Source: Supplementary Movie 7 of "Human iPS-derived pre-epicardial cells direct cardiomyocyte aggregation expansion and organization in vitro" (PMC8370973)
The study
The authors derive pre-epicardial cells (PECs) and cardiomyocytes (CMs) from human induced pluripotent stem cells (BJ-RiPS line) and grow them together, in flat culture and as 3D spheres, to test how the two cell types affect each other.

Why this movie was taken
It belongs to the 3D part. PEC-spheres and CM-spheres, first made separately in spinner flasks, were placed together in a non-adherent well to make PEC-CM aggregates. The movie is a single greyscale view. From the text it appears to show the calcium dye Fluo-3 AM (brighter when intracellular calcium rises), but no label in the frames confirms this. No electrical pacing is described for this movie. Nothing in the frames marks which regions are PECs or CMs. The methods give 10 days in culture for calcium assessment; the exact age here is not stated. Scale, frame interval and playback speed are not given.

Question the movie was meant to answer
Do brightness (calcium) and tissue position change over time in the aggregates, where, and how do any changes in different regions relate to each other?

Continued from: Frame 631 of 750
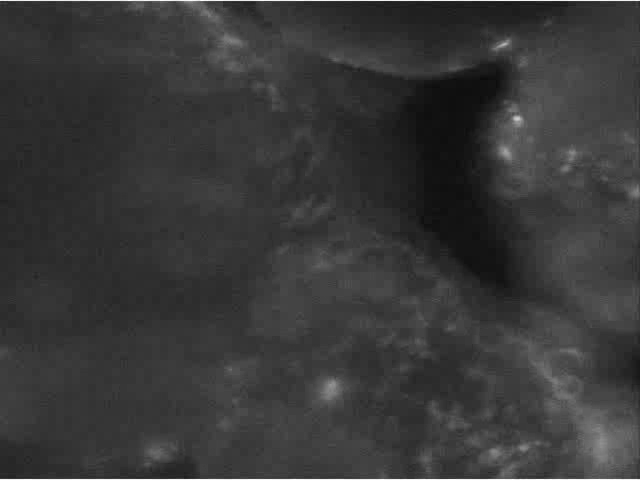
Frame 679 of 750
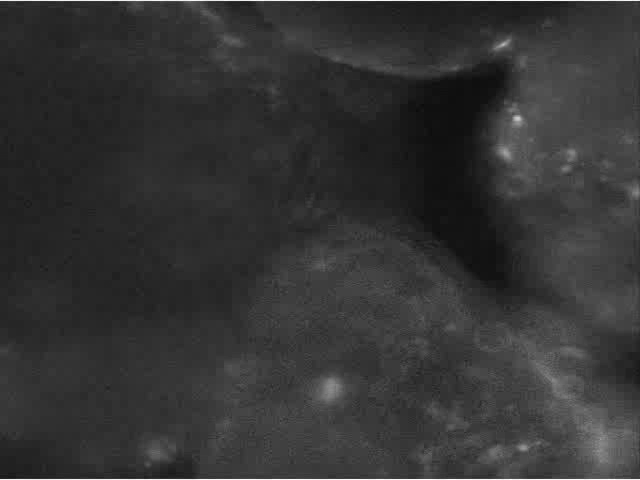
The active tissue finishes recovering from its fifth beat and the lower lobes are very probably starting a sixth. Lobes and large body dim slowly through frame 671, the shallow tail expected as SERCA and sodium-calcium exchange bring calcium close to its diastolic level. At frame 679 the lobes brighten together up to the edge facing the gap, while the large body stays at its low level. The rise is small and carries compression grain, but the same appearance at frame 285 proved to be an upstroke.

If confirmed, this onset falls about 131 frames after the fifth, matching the earlier 131 to 132, so the pacemaker cells are still reaching threshold at a nearly fixed rate. The granular patch again stays dimmer than its surroundings, consistent with fewer active cells or less dye there.

The bodies across the gap show no matching rise. Bright spots and margins are still at rest, as expected before shortening begins. One-to-one driving predicts that the large body will follow near frame 683.

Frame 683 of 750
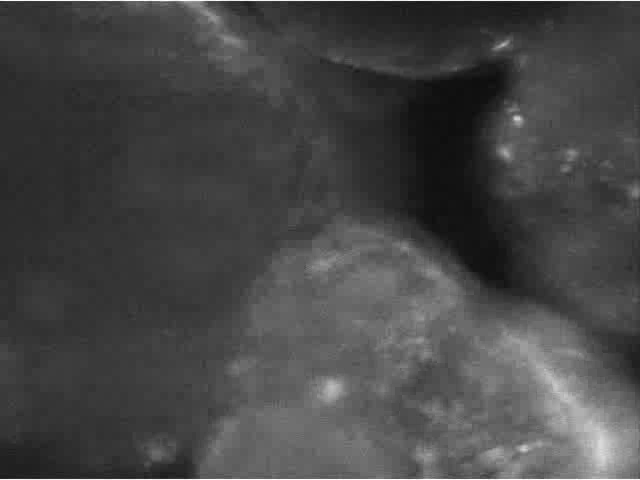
The active tissue fires its sixth unpaced beat, confirming that the faint brightening at frame 679 was an upstroke. The lower lobes, including the smooth rounded one, climb steeply through frame 680, pass about half their rise at frame 681 and reach about 70% by frame 683, as expected of self-amplifying sarcoplasmic reticulum release. The large body is still at rest at frame 680 but is brightening by frame 683, most clearly along its distant rim, as one-to-one driving predicted.

The large body has now followed all six beats with a similar lag. A weak junction might be expected to drop some beats, so conduction here is slow but reliable, probably helped by the long interval, which lets both regions recover excitability. A shared source out of view still fits.

The granular patch again stays dimmer than its surroundings. The bodies across the gap do not respond clearly. By frame 683 the lobes' bright spot and ring-shaped surface cell are starting to shift away from the large body, so contraction follows calcium on this beat as well.

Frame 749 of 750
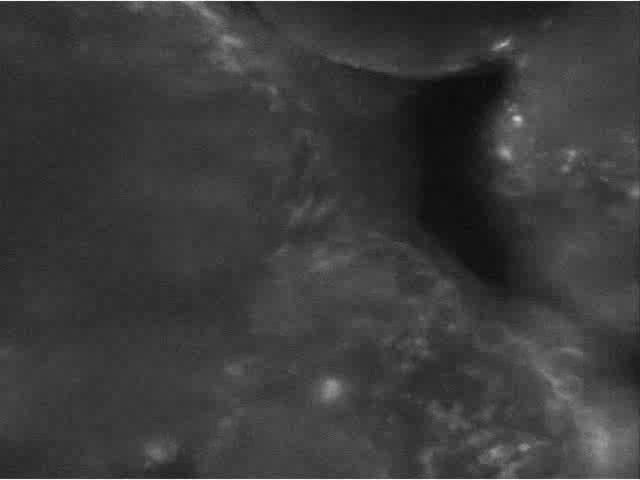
The active tissue completes its sixth calcium rise, contracts and relaxes, and is well into calcium recovery as the movie ends. Lower lobes and large body are both brightest near frame 694. By frame 705 the lobes have clearly dimmed while the large body has lost less, the same lag in recovery as in earlier beats. Both then fade at a slowing rate to frame 749, probably as SERCA and sodium-calcium exchange clear calcium. The lobes move away from the large body, farthest near frames 696 to 699, and are mostly back between frames 715 and 730. The smooth lobe again nearly merges with its surroundings, and ring-shaped surface cells reappear along the crest. A regular seventh beat would fall near frame 810, after the end.

Across six beats, the lobes and large body keep a steady rhythm in fixed order, best explained by one pacemaker with slow but reliable coupling, though a shared unseen source remains possible. Each release is followed by a small, reversible contraction, so excitation and contraction are coupled in the lobes; the large body moves less and may be partly dragged. The bodies across the gap never clearly join and do not move with them, so they are probably uncoupled or non-excitable; their cell type is unknown.

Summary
The aggregate behaves as a self-paced cardiac tissue in which some bodies beat in fixed order and others stay silent. If the signal is Fluo-3, it reports calcium rising as spontaneous action potentials trigger entry through L-type channels and sarcoplasmic reticulum release, as known in cardiomyocytes. The lower lobes fire almost together near frames 22, 154, 285, 416, 548 and 679, a steady 131 to 132 frames apart. The large body follows every time, about four frames later; its interior roughly doubles in brightness and its distant rim gains more. Both peak about 15 frames after the lobes' onset, then fade for most of the cycle, probably as SERCA and sodium-calcium exchange clear calcium while dye buffering prolongs the tail. The lobes dim first. Each release is followed by a small contraction: the lobes shift away from the large body, farthest about 20 frames after onset, and relax before calcium has cleared. One pacemaker in or near the lobes, slowly but reliably coupled to the large body, explains this best. Six beats pass with peaks within about 1% of each other; real time is unknown.

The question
The movie largely answers it. Brightness changes rhythmically and one-to-one in the lower lobes and large body. Frames 287 to 291, 416 to 423 and 548 to 553 show the lobes rising first; frames 322, 450 and 580 show them recovering first. Tissue position changes too, slightly but on every beat: the lobes' bright spot moves by about a sixth of its width and ring-shaped surface cells by about a seventh of their diameter, then return. The large body's rim moves the same way by less than half as much. Spots across the gap stay still, which rules out stage drift. The bodies there brighten by only about a tenth in step, probably scattered light. This agrees with the authors' legend, which describes spontaneous contraction, propagated calcium transients and coupled electromechanical activity. The movie cannot show which bodies are PECs or CMs, how the regions connect, or, without a control, whether PECs alter calcium handling.

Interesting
The lobe-to-body lag stays near four frames and no beat is dropped. Slow conduction through few gap junctions, or a layer of non-muscle cells, could explain this; elsewhere a fibroblast spheroid between cardiomyocyte spheroids delays conduction markedly (PMC5929561). A shared source out of view could too. I am confident of the order, moderately of coupling. Faster voltage imaging over a wider field, cutting the contact or blocking gap junctions would test it.

The bodies across the gap do not beat beside beating tissue. They may be pre-epicardial, uncoupled cardiomyocytes or poorly dye-loaded; their stillness is clear, its cause is not. Pacing them, checking dye response with an ionophore, and staining afterwards for WT1, cardiac troponin T and connexin 43 would separate these.

Movement ends well before the calcium signal does. Contraction that starts after calcium and ends before its tail is known in iPSC-derived cardiomyocytes (PMC5754453), but dye buffering may exaggerate the tail here. I am sure of the movement in the lobes, unsure whether the large body shortens or is dragged. A lower-affinity dye, motion imaging without dye and tracking after separating the bodies would help.

